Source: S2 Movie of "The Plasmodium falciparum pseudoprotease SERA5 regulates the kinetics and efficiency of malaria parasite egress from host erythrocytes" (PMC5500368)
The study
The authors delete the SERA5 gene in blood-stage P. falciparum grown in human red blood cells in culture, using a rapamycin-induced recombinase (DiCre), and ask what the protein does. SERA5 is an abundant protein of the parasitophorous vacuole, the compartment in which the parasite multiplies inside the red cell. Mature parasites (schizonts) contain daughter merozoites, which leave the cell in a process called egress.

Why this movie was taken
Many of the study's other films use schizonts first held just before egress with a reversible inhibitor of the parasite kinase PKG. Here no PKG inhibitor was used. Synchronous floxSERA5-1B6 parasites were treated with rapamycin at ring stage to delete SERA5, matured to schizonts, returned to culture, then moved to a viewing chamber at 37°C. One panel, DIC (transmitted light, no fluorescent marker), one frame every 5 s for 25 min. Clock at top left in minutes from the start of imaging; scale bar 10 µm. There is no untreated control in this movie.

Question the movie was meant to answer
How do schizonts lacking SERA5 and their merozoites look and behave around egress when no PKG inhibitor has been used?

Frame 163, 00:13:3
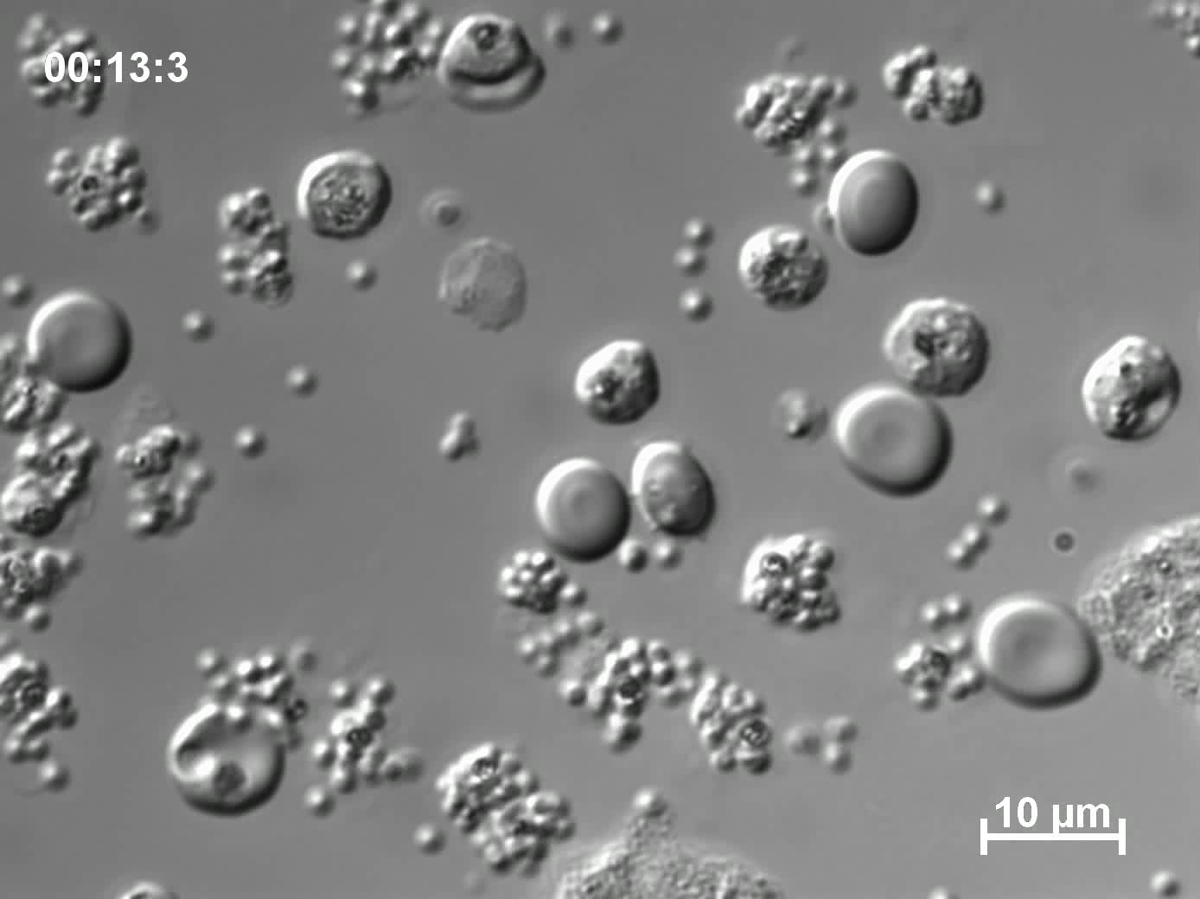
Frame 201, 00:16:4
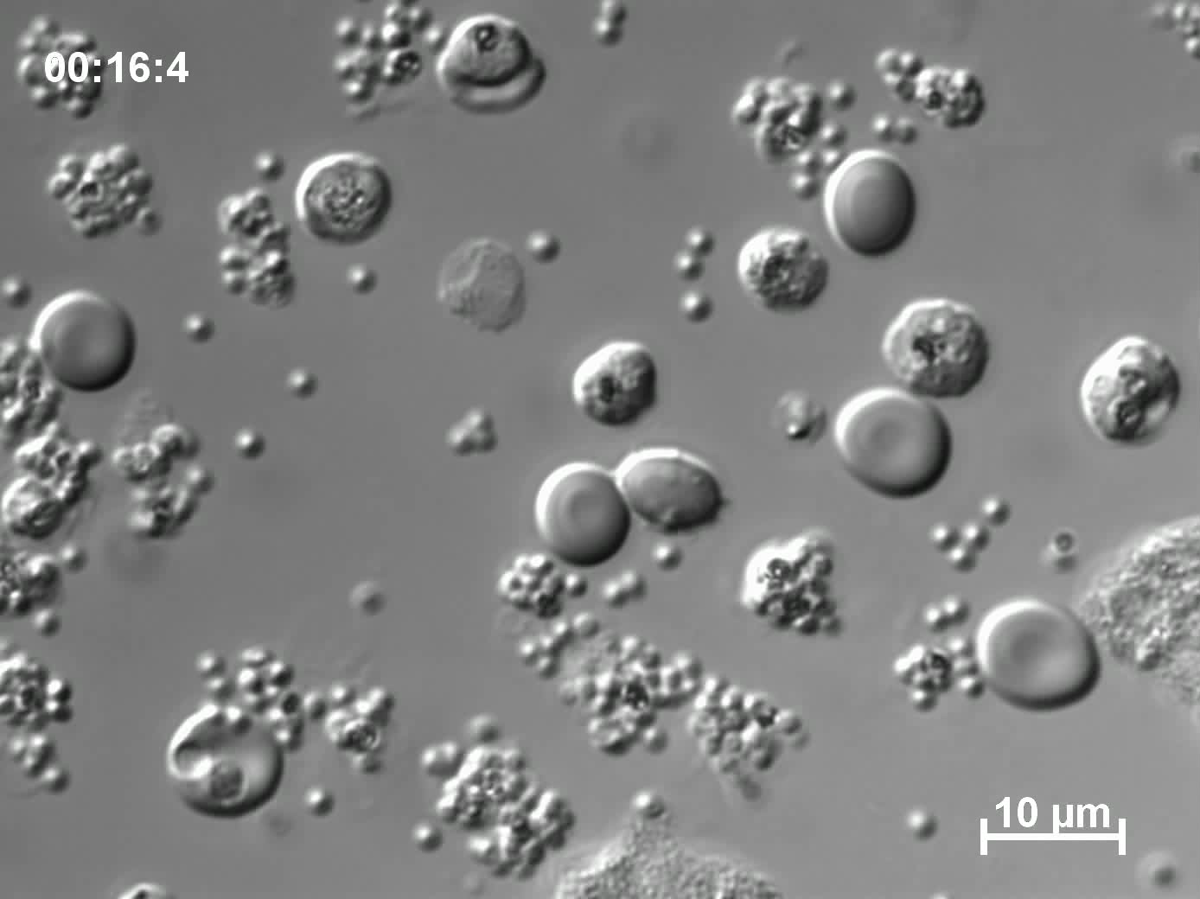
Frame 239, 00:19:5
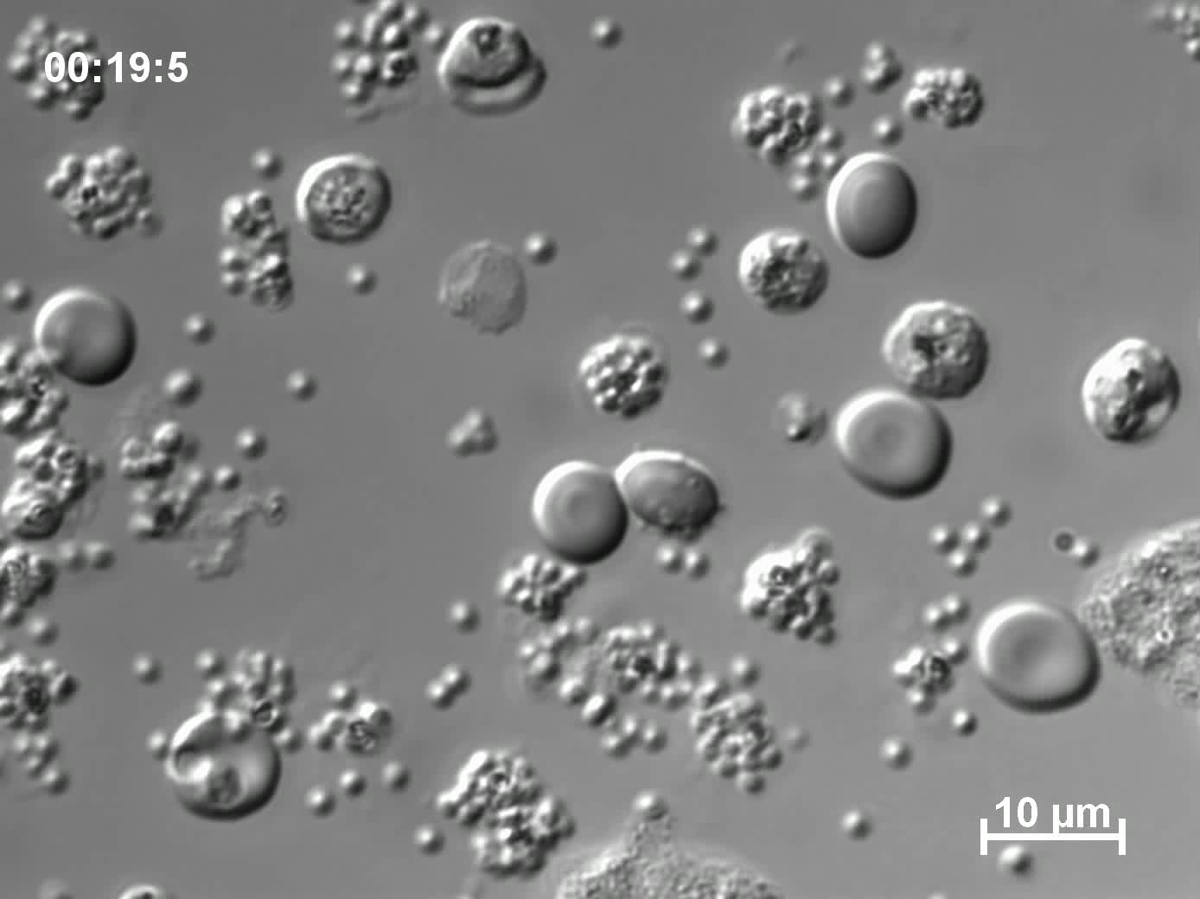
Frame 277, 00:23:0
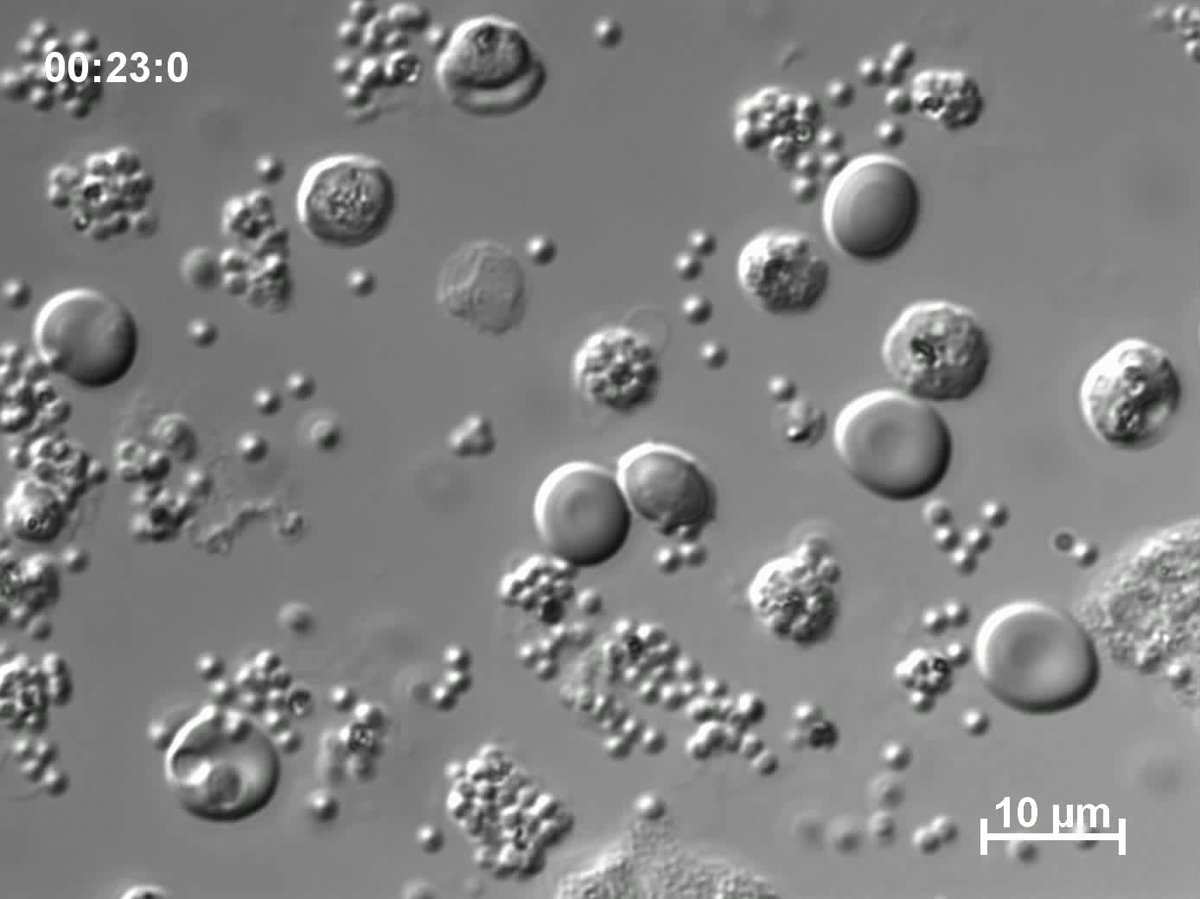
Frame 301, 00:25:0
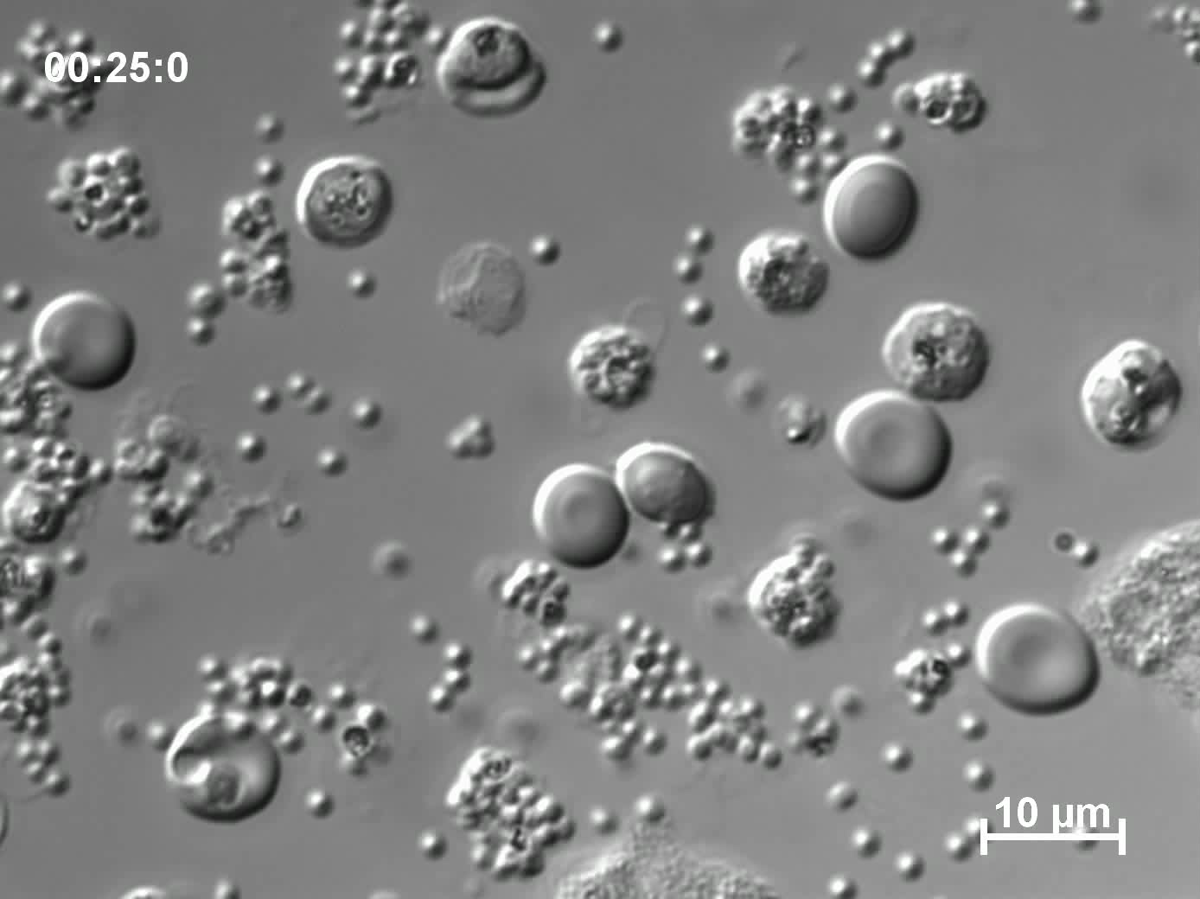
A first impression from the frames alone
Red cell opens within one 5 s step but merozoites keep the footprint of the intact cell for over seven minutes. Seen: the refractile edge and dense interior are present at frame 206 and gone by frame 215, and the notes place the loss within one 5 s interval. The merozoites then form a rosette around a dark centre that is no wider than the earlier cell at frame 301. Known: merozoites normally scatter within seconds of rupture. Inference: loss of the red cell barrier is uncoupled from separation. Probably vacuole membrane, collapsed host membrane or cytoskeleton still wraps the merozoites, or they adhere to each other. This is the only complete rupture from an enclosed start in this movie, so it is the best test here that clustering is not only a feature of clusters formed before filming.

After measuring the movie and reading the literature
Opened malaria cell keeps its merozoites bundled
In the one rupture filmed here, a parasite-filled red cell lacking the protein SERA5 breaks open within five seconds, yet its daughter parasites stay bundled and moving in the same small area for at least seven minutes, probably held by leftover membrane, as the authors already reported.

Three tests that the causal claim needs were not available: a matched untreated control in this movie, a membrane label, and a blind count of spread after rupture. What follows is therefore firm on what one cell did and weaker on why.

A mature malaria schizont normally ends with a burst that throws the merozoites apart. In this film one schizont near the centre, the only rupture from an enclosed start, changes from a smooth bright-edged cell at frame 214 to a knot of separate merozoites at frame 215. The footprint was 31.7 µm² before and 30.5 µm² in the last 100 s, seven minutes later, after a brief 24% widening at frame 216. The image within the pack goes on changing about three times as much per frame as before rupture, so the merozoites are moving.

Release was not nil: one merozoite is outside the pack at frame 215 and leaves through a faint veil. Later a thin loop, probably slack membrane, stands beside the pack. It is seen by eye from about frames 226-236 but is clear in a line profile only from about 260-270. Contrast loss by itself marks vacuole rupture and poration, so "partly opened" is safer than "opened".

Clusters occur in all three opened movies with SERA5-null cells, S5 in overview only. The tight, unspread pack is rarer. Among events I followed by eye it occurs in 2 of 9 null cells, including an S4 cell that ejects about four merozoites and then stays packed for about 14 min. It also occurs in about 1 of 5 mock-treated cells in S1, and an S3 cell with SERA5 present stays loosely clustered. These counts do not separate the genotypes, and this single event cannot be attributed to SERA5 loss.

The paper already reports the event. The movie legend points to "a single abortive egress event (centre of video at ~17.5 min)", and the text explains clusters by merozoites trapped in partly ruptured membranes. Fig 4 gives the control and null contrast, S2 Fig C shows labelled host membrane on clusters, Fig 5C shows vesicles and rings, rings being present in controls too, and Fig 8 draws the model.

What is left is a measurement: this cell shows no net spread in 7.2 min where the paper stresses gradual dispersal. The observation is real, its explanation is plausible and published, and its link to SERA5 rests on the paper's population data.

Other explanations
1) Vacuole rupture and poration with the red cell membrane almost closed (a prolonged E64-like state): about 35% as a description of the state; it overlaps the best explanation. For: the paper ties sudden contrast loss and moving internal merozoites to vacuole rupture and poration; the footprint is kept. Against: a merozoite escapes at 215-218, so there is at least one hole. Deciding test: phalloidin or membrane label, not possible here. 2) Merozoites stick to each other or to the residual body: about 15%, not tested. For: dark body at the centre. Against: continuing rearrangement within a constant outline. 3) Damaged schizont lysing in the chamber: about 8%. For: a pale lysed cell in S3 keeps its contents for about 20 min. Against: that cell is pale, with static contents and an unbroken rim. 4) Ordinary variability unrelated to SERA5 (concerns cause, so it can be true together with the best explanation): about 25% for this cell. For: 1 of about 5 mock-treated S1 events stays a rosette from about frame 115 to 244, and one S3 cell stays clustered. Against: the paper's paired population data and rupture-aligned stills (Fig 4). 5) Focus, drift or decoding artefact: under 1%; the neighbouring red cells do not change.

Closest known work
PMC5500368 (source; opened): same cell, same event, same explanation. Left as new: only the footprint measurement and the lack of any net spread in this one cell. PMC8167364 (SERA6/MSA180; opened at selected passages): host membrane rupture depends on SERA6 breakdown of beta-spectrin; it cites the source for SERA5; no match for this event in the passages read. PMC8479079 (MSA180 knockout; opened at selected passages): merozoites spread inside a host cell that does not open. PMC4608996 (MSP1 and spectrin; opened, abstract and start only): severe egress defect without surface MSP1. PMC5612957 (heparin traps merozoites within erythrocytes): search abstract only, not opened.

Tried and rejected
Automatic detection of ruptures by local frame difference failed: top hits were mostly moving cells and edges, so events in other movies were picked by eye. The first footprint mask merged the schizont with its neighbour in frames 1-50 (about 9,000 px), so the baseline uses frames from 110 on. The same mask on the S4 event merged with a neighbour; its numbers are not used, only the images. No footprint was measured on a scattering control cell, so the positive control for the spread measure is missing; scattering was judged by eye. The line profile did not resolve the loop before about frame 260. The idea that the loop is new was dropped because Fig 5C shows similar rings in control and null cells.

